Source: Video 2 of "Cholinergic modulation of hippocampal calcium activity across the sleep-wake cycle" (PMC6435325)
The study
The authors image calcium in neurons of hippocampal CA1 in freely behaving mice with a head-mounted miniature microscope and an implanted GRIN lens. They relate it to behaviour and local field potential, and manipulate septal cholinergic neurons and muscarinic receptors.

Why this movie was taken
It belongs to the chemogenetic experiment. ChAT-Cre mice express the excitatory DREADD hM3Dq in medial septal cholinergic neurons; CNO is its ligand. CA1 neurons express GCaMP6f (greyscale, brighter when calcium rises), in cell bodies and also in dendrites. Four labelled panels: A, vehicle i.p.; B, CNO i.p. (1 mg/kg); C, vehicle i.h. (into the hippocampus on the imaged side); D, CNO i.h. (300 µmol/L, 1 µl). Animals were recorded first after vehicle, then 30 min after CNO; the matching analysis is of quiet wakefulness. Acquired at 20 frames per second; the caption gives 20 s. Display processing and contrast scaling across panels are not stated. No scale bar.

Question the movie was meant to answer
Does CA1 calcium activity differ between vehicle and CNO, given by either route, and if so how?

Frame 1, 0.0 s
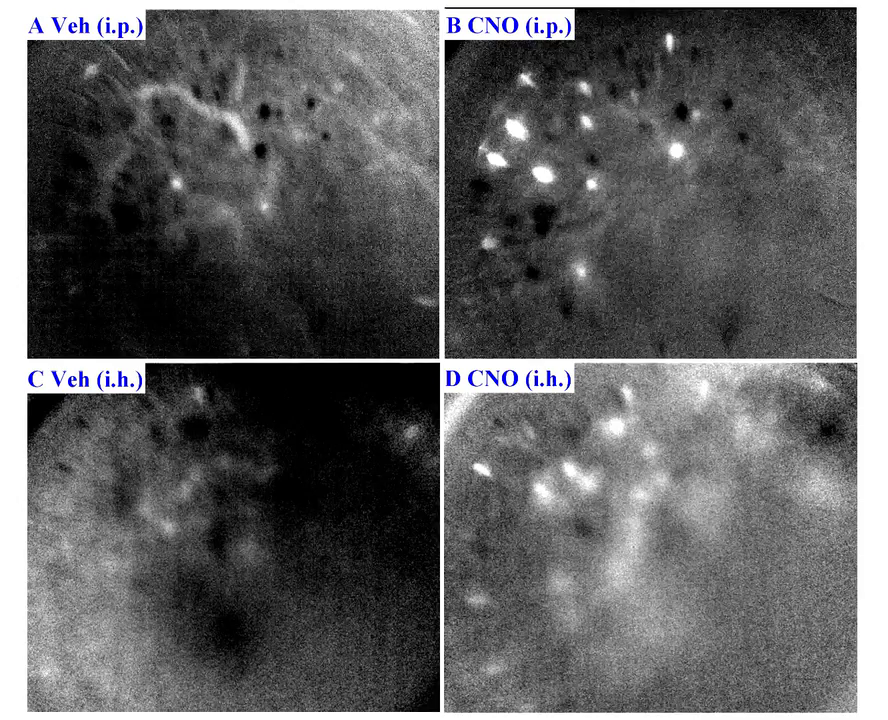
The system is a patch of hippocampal CA1 in awake mice, where GCaMP6f reports calcium in pyramidal-type neurons. Calcium enters mainly through voltage-gated channels during spikes and through NMDA receptors, so a soma brightens after it fires, especially in bursts, and then fades as calcium is cleared. Medial septal cholinergic axons normally tune this excitability. In other work, M1 receptors close Kv7 potassium channels and depolarise CA1 pyramidal cells (PMC4677984), while released acetylcholine also recruits interneurons and damps some glutamate inputs (PMC6582433). CNO drives hM3Dq in those septal neurons: systemically it can reach their somata and terminals, whereas intrahippocampal CNO should act mainly on local terminals.

At this instant, vehicle i.p. tissue has only a few small active spots, one of them a soma at the upper edge, plus a long, branched process about as wide as a soma, probably a vessel border or out-of-focus neuropil rather than a dendrite. The matching dark spots suggest that the i.p. panels show the same field, and after CNO about a dozen compact somata are bright together. One site dark under vehicle is bright here, so soma-sized dark spots may be neurons below a reference calcium level. After i.h. CNO, several somata are bright amid a diffuse glow, perhaps out-of-focus cells or neuropil, while its vehicle counterpart is mostly quiet.

More cells therefore appear calcium-loaded with CNO by both routes, but one frame cannot separate sustained drive from a chance burst, and unknown contrast scaling limits brightness comparisons.

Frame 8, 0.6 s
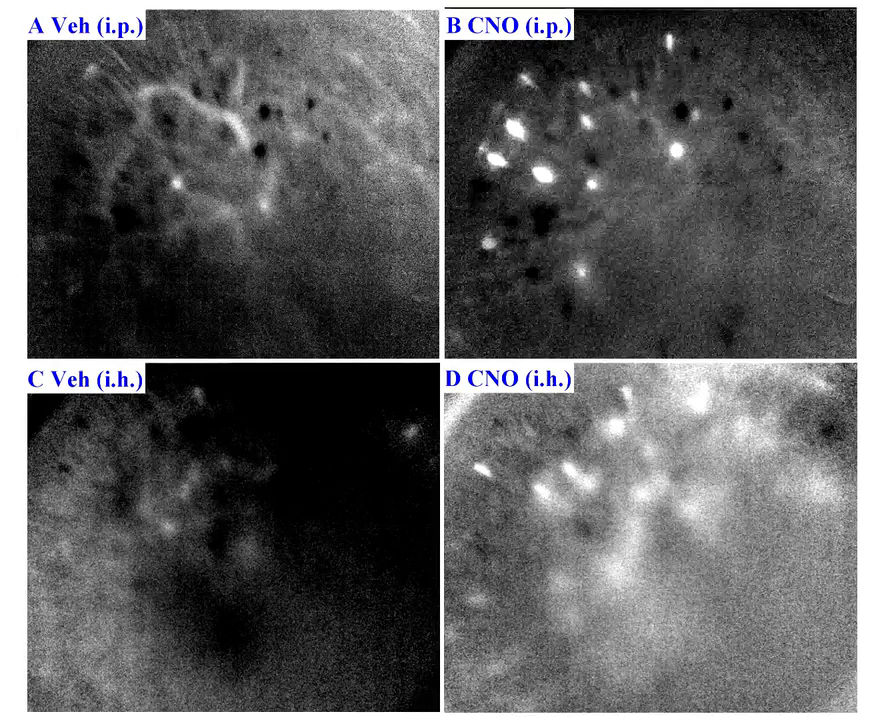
After CNO by either route, the CA1 cells that were calcium-loaded mostly stay loaded. In the i.p. CNO field, nearly all of the dozen somata are equally bright 0.6 s later; one soma at the upper side of the cluster has lost about a sixth of its contrast, and no clear new cell joins. A GCaMP6f transient from a brief burst would usually fall visibly in this time, so repeated spiking or slow calcium clearance probably maintains most of them. Display saturation could hide a decline, and steadily bright, indicator-rich cells remain possible.

The i.h. CNO tissue is more dynamic: a soma near the upper edge grows brighter while nearby diffuse patches rise, suggesting fresh calcium entry in that cell and in out-of-focus cells or neuropil. Two faint cells at the opposite side fade, so the neurons are not changing in unison.

Under i.p. vehicle, the active soma at the upper edge is already clearing calcium, down by about a fifth in 0.6 s, which shows what an unsustained signal looks like. The long process is unchanged, and no new soma joins. The i.h. vehicle field darkens throughout, which suggests a background or display shift rather than cells falling silent.

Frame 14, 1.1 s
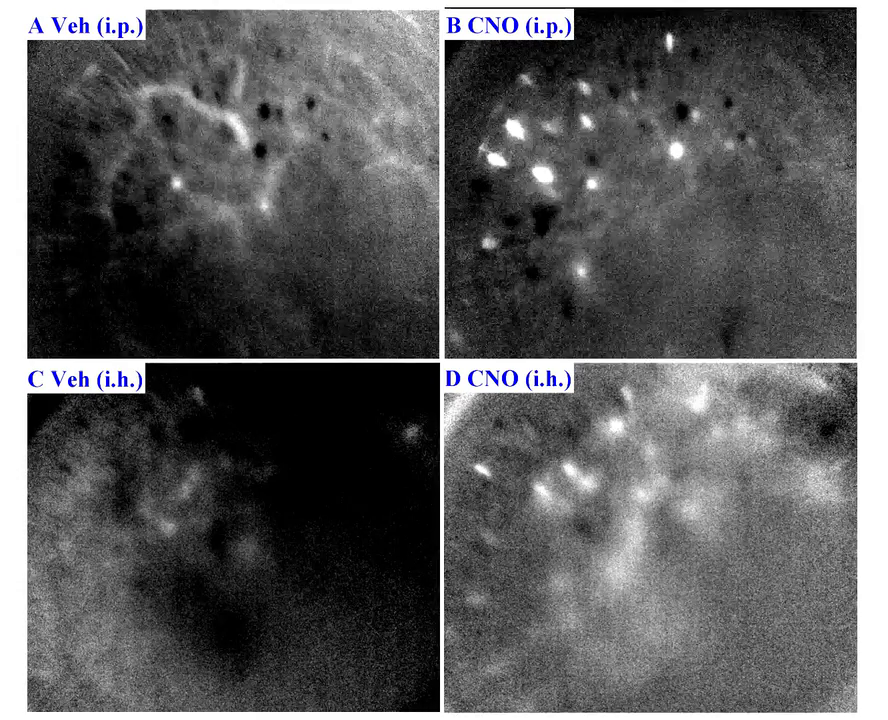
After local CNO, the CA1 cell that had just taken up calcium is now clearing it. The soma near the upper edge is still bright at 0.8 s, then shrinks and dims by 1.1 s, and the diffuse patches beside it fade too. That pace fits a GCaMP6f transient ending as firing stops and pumps and exchangers remove calcium. The compact pair of cells and the most peripheral soma stay bright, so a general display shift cannot explain all of the decline.

In the i.p. CNO field, most of the bright somata persist, and two faint spots emerge, one among the bright cluster and one beside a dark spot on the far side. These are probably weakly active cells joining. The soma at the upper side of the cluster keeps fading, so at least one cell that began loaded was near the end of a transient rather than held.

Neither vehicle field recruits clear somata. Under i.p. vehicle, the upper-edge soma has lost about 40% of its contrast in 1.1 s, whereas the long process is steady and about as wide as a soma, more like a vessel border or out-of-focus neuropil than an active dendrite.

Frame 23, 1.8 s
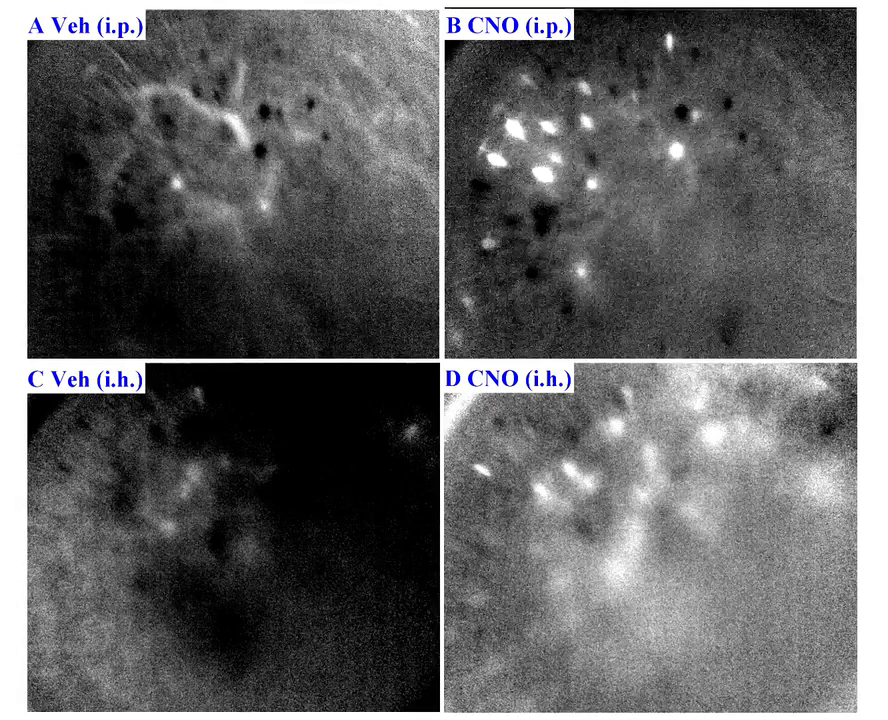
After CNO by either route, CA1 is recruiting new cells one at a time rather than in a single synchronous burst. In the i.p. CNO cluster, a dim soma has climbed gradually since about 1.1 s, as if repeated spikes were adding calcium, and by 1.8 s a neighbour beside a persistently bright cell lights up abruptly, as expected after a spike burst. The faint far-side spot fades, so its activity was brief. The soma at the upper side of the cluster has lost about half its initial signal, so recruitment and clearance run side by side.

With local CNO, a soma emerges from the diffuse glow by 1.6 s and strengthens by 1.8 s, while the nearby cell that fired earlier keeps clearing calcium. Opposite changes in neighbours argue against a display shift. Muscarinic depolarisation probably makes these cells readier to fire, with individual synaptic inputs setting when.

Vehicle tissue is not silent. Under i.h. vehicle, a spot at the end of the curved band flares between about 1.3 and 1.6 s and is already weaker by 1.8 s, a small, brief transient. Under i.p. vehicle, the upper-edge soma keeps clearing, and the branched process and two small spots hold.

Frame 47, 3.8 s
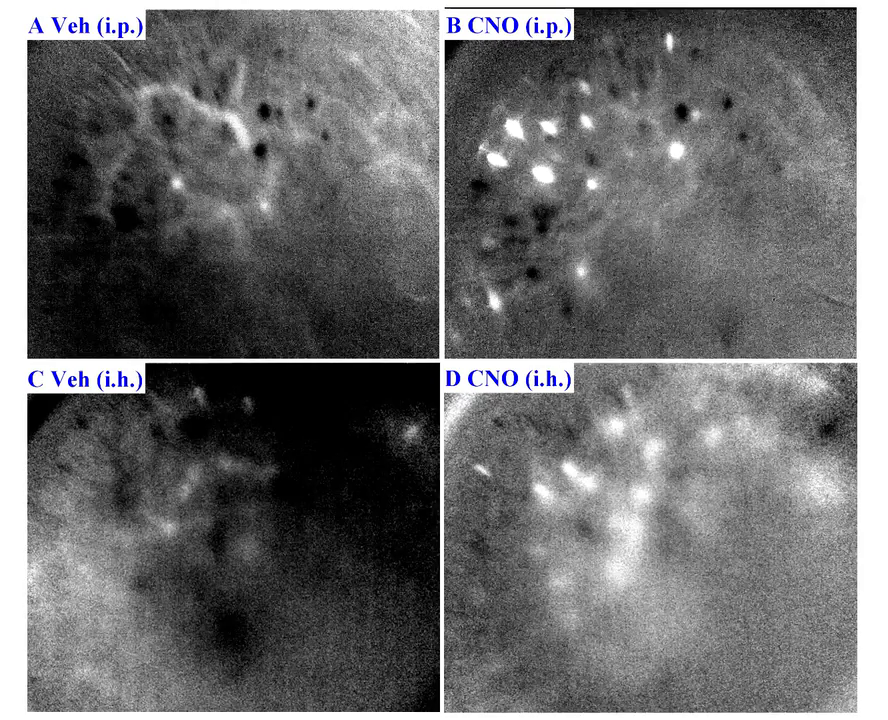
After CNO by either route, individual CA1 cells continue to turn calcium signals on and off against a background of cells that stay loaded. With local CNO, the soma that had emerged from the glow peaks near 2.5 s and then decays to a faint spot by 3.8 s, while the compact pair nearby stays bright. That decay of about a second fits firing that tapers off while calcium is being cleared.

In the i.p. CNO field, a peripheral soma begins faintly around 2.8 s and becomes intensely bright by 3.8 s. This slow climb suggests repeated spikes adding calcium faster than it is cleared. Of the two cells recruited earlier, the abrupt one fades within about a second while the gradual one is still holding. Two somata that were bright at the start, at the upper side and the outer margin, have now lost most of their signal, so they were clearing calcium all along and were not simply rich in indicator. The brightest somata have held for nearly 4 s, so one brief burst cannot explain them; sustained firing or high resting calcium could.

Under i.h. vehicle, one small, weak spot appears near the upper edge, so baseline activity continues. Under i.p. vehicle, the upper-edge soma has cleared almost completely, and the branched process has not changed.

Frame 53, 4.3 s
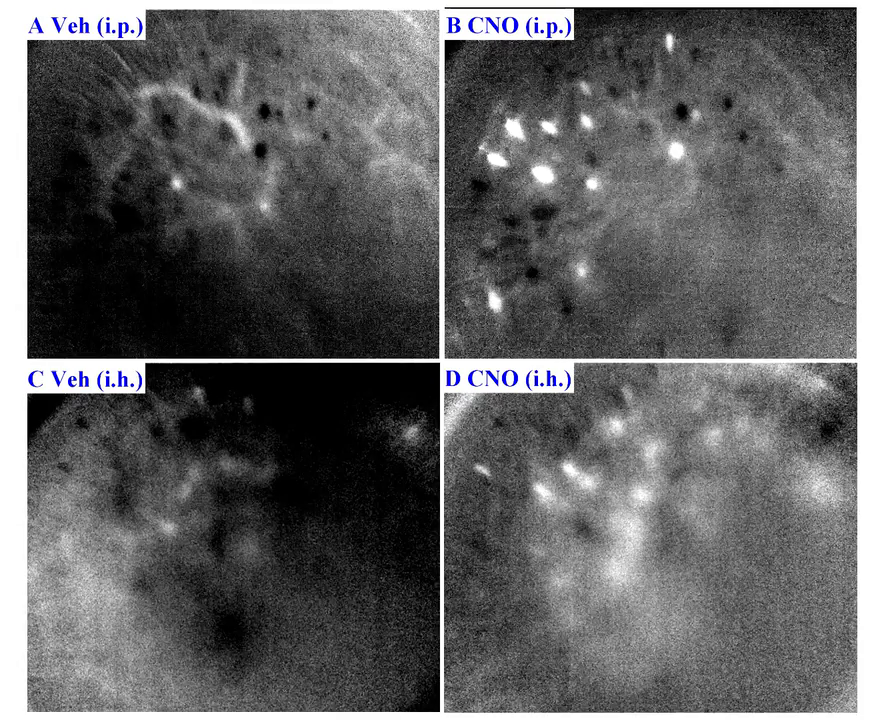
After local CNO, CA1 is in a lull, with calcium signal falling in several places and no new soma lighting up. The soma near the upper edge dims and the diffuse column at the centre of the field fades, mostly after 4.0 s, while the compact pair shrinks only slightly and stays bright. The fade may reflect calcium clearance in out-of-focus cells and neuropil once their input drops. However, the surrounding background dims as well, so a small focus or display change probably contributes.

In the i.p. CNO field, the brightest somata hold, including those at the periphery, so the recently recruited cell has not yet begun an obvious decline. Continued spiking could sustain it, although saturation would hide a partial fall. Within the cluster, one lobe of a dark patch starts to lighten while the rest of the patch stays dark, which suggests that this lobe is a single neuron beginning to take up calcium from below its reference level.

Under i.h. vehicle, the weak spots and curved band persist as the background dims, without somatic recruitment. The i.p. vehicle process also remains while its surroundings darken. Neither gives clear evidence of new firing, so the CNO fields still differ mainly in how many cells stay loaded.

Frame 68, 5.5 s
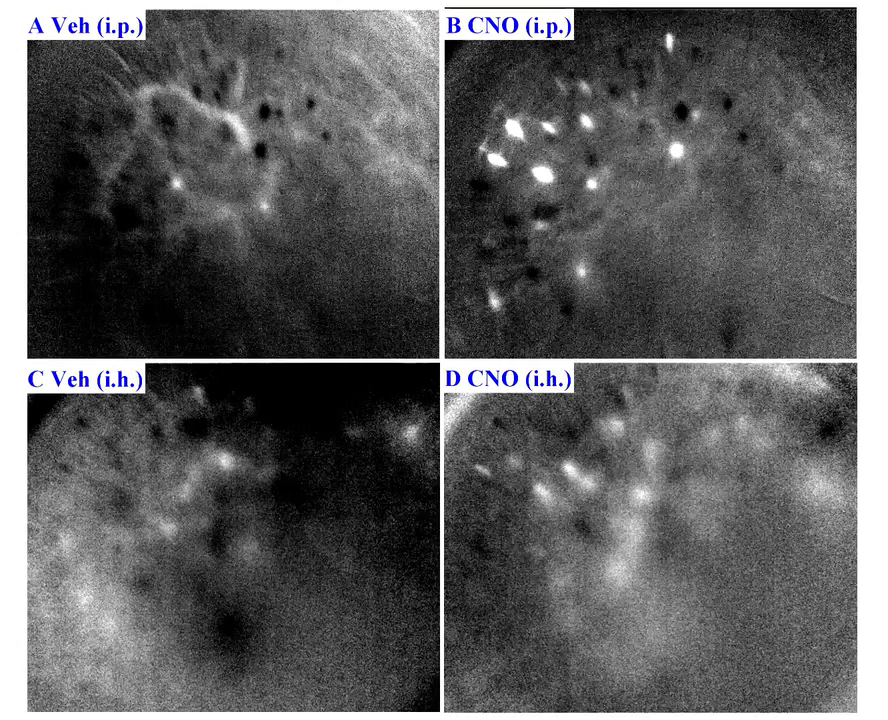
Local vehicle CA1 now recruits a stronger neuron than before, so the contrast with CNO is one of degree. In the i.h. vehicle field, a soma-sized spot on the curved band strengthens from about 4.8 s and is brightest at 5.5 s, consistent with spike-driven calcium entry. Diffuse patches near the lens border also rise, but so does some background, so they are less certain. Under i.p. vehicle, a soma at the upper edge flickers on near 4.8 s and is nearly gone by 5.3 s, while the two spots and the process do not change.

Under i.p. CNO, cells trade places. The lowest bright soma dims progressively over about a second, while one lobe of a dark patch in the cluster lightens, passes its surroundings by about 4.8 s and becomes a bright soma by 5.5 s. The dark lobe was therefore a quiet neuron lying below a reference level, and its slow climb suggests repeated spiking. The fading cell is probably firing less and clearing calcium, so fixed indicator brightness cannot explain its signal; its brightest neighbours still hold.

After local CNO, the compact pair holds as the diffuse column weakens slightly, and one faint spot emerges beside the pair at 5.5 s, too recent to call a transient.

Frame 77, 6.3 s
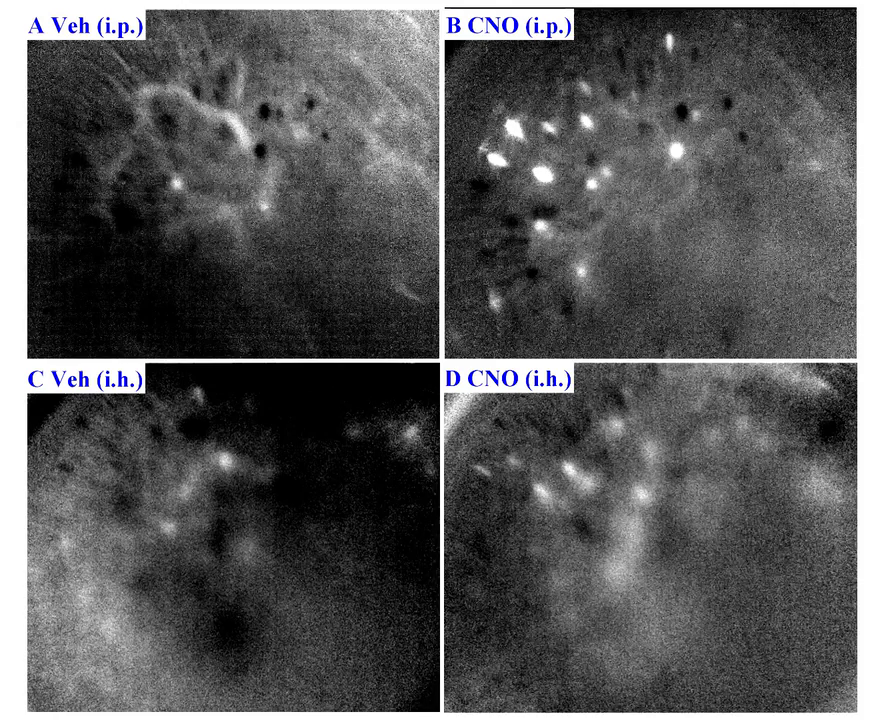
After i.p. CNO, CA1 keeps turning over its active cells while a core of neurons stays calcium-loaded. The soma that arose from one lobe of the dark patch, already bright at 5.5 s, climbs further by 6.3 s, so continued spiking probably added calcium. A second cell lights up by 5.8 s next to an already active neighbour, while the lowest soma keeps fading. These opposite changes within one field point to cell-specific firing.

After local CNO, the faint spot beside the pair strengthens through 5.8 to 6.0 s and weakens by 6.3 s, resembling a small, brief transient. The pair holds; the column fades, but so does the background.

Under i.h. vehicle, the recruited soma stays bright as its surroundings dim, supporting real calcium entry there; the earlier diffuse rise was probably mostly background. Under i.p. vehicle, neither small spot changes beyond the background, and no new soma appears. Those two spots stay bright without any CNO, so a lasting signal is not unique to CNO tissue.

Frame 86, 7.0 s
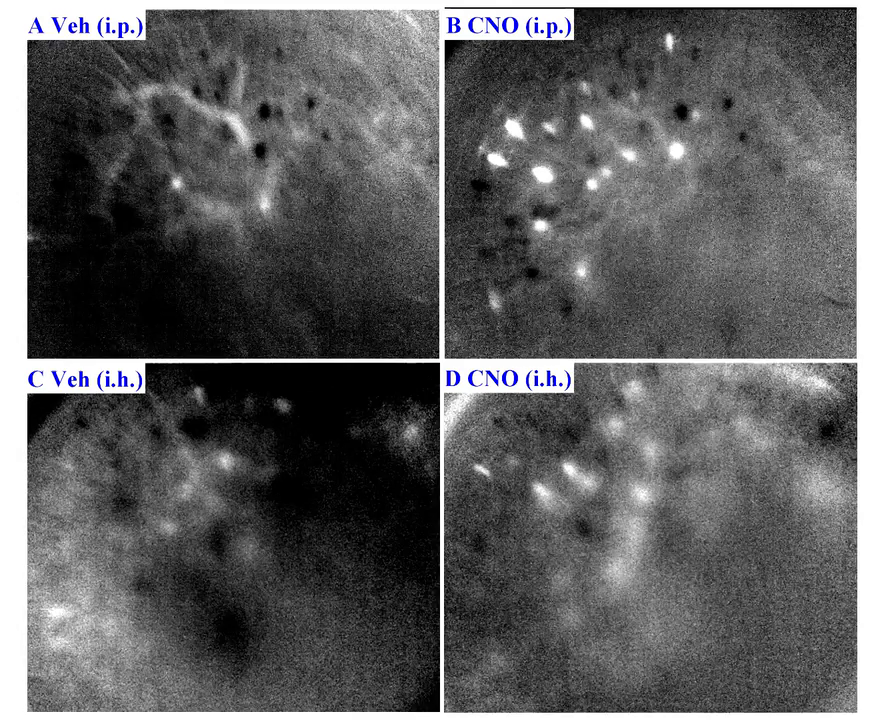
All four CA1 fields now gain calcium signal in individual cells or spots, so vehicle tissue is less quiet than the earlier frames suggested. After i.p. CNO, a soma between the small pair and the bright far-side cell is faint at 6.8 s and clearly loaded by 7.0 s, a rise fast enough for a spike burst, while the core somata hold.

After local CNO, the most peripheral soma brightens by 6.5 s and stays bright, and another emerges near the upper edge from 6.8 s. The weak spot beside the pair does not follow, so these cells are probably driven separately.

Under i.h. vehicle, several sites rise by 7.0 s, including a spot near the upper edge, a patch near the lens border and a formerly dark site, as the earlier recruited soma dims. Under i.p. vehicle, one small spot, a weak site near the curved process and a site among the dark patches all step up at 6.5 s, and the last is nearly gone by 7.0 s. Because they start together and end separately, a brief shared input is more likely than a focus shift. CNO still differs mainly in how many cells stay loaded.

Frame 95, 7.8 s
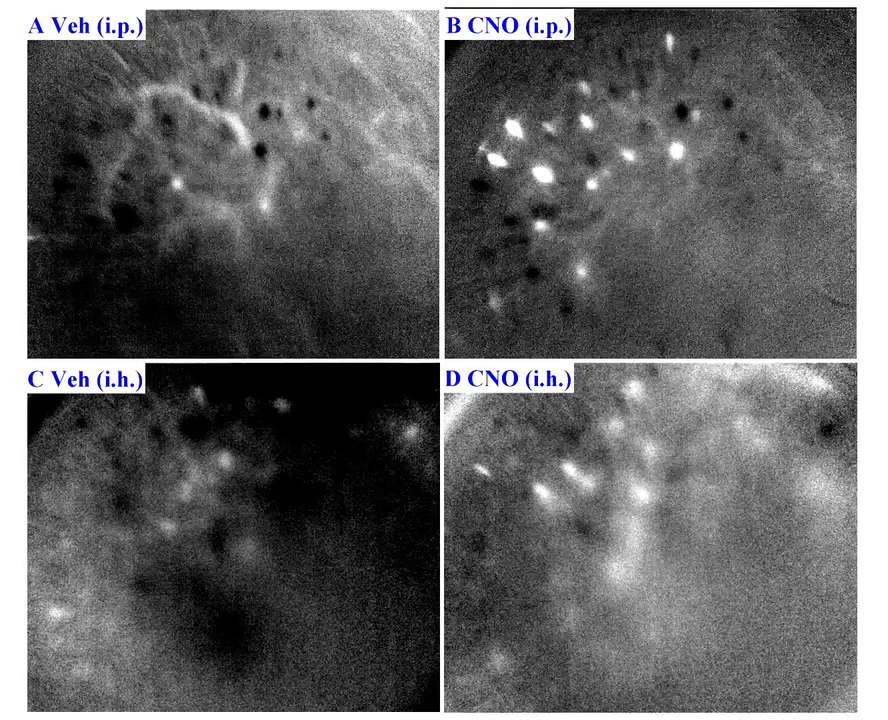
After i.p. CNO, CA1 is now losing its briefly active cells while the core somata stay loaded. One member of the small pair shrinks steadily from 7.0 s to a faint spot by 7.8 s, and the lowest soma keeps dimming. This fits calcium clearance after firing stops, while the bright cluster and far-side cell show no obvious fall and no new soma clearly joins.

After local CNO, the soma near the upper edge strengthens by 7.3 s and then roughly holds, and the compact pair persists. A separate cell near the lower lens border becomes more distinct from 7.5 s, while a diffuse patch nearer the column fades. These opposite changes suggest independent firing, although the background also shifts.

Under i.h. vehicle, the upper-edge spot peaks near 7.3 s and loses about a third of its signal by 7.8 s, a short transient, and the formerly dark site falls back at once. The patch near the lens border keeps its contrast as its surroundings darken, so its dimming is not clearance. Under i.p. vehicle, both small spots hold without new firing.

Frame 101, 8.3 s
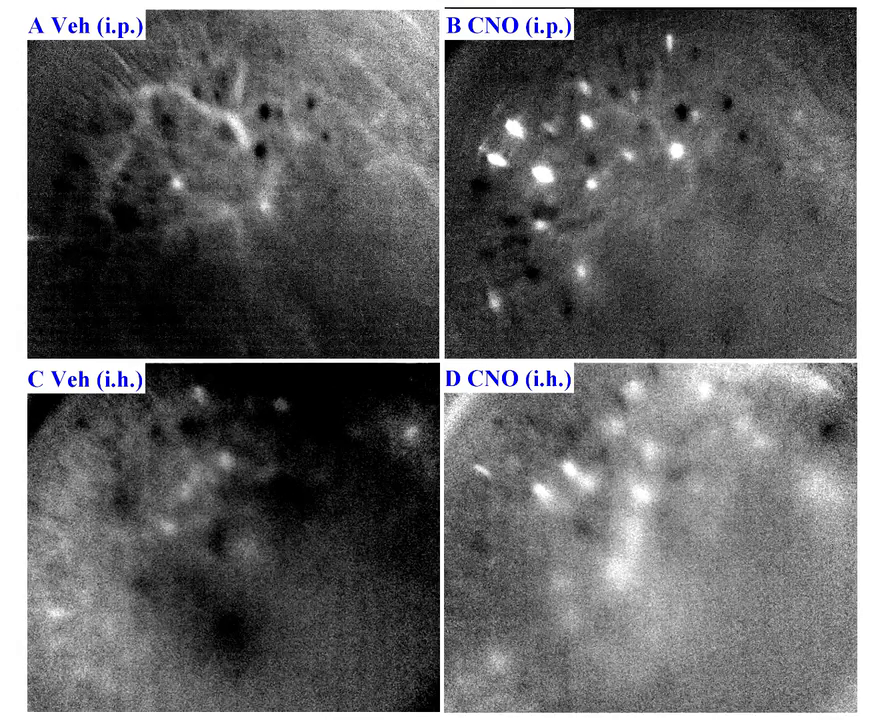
After CNO by either route, CA1 continues to activate cells individually, and a neuron can fire again before it has fully quietened. In the i.p. CNO field, the lowest soma, which had faded for several seconds, is still dim at 8.0 s but clearly bright by 8.3 s, suggesting a new spike burst. Meanwhile the cell that loaded near 7.0 s, between the small pair and the bright far-side cell, shrinks and dims as it probably clears calcium. The core somata hold.

After local CNO, a second soma beside the upper edge appears by 8.0 s and stays bright at 8.3 s, a rise fast enough for fresh spike-driven calcium entry. The general background also brightens, so the stronger column and a faint spot below the pair are less secure.

Under i.h. vehicle, a spot near the lens border fades while its surroundings brighten, favouring calcium clearance over a display shift. Under i.p. vehicle, one small spot weakens and its partner holds, without new recruitment.

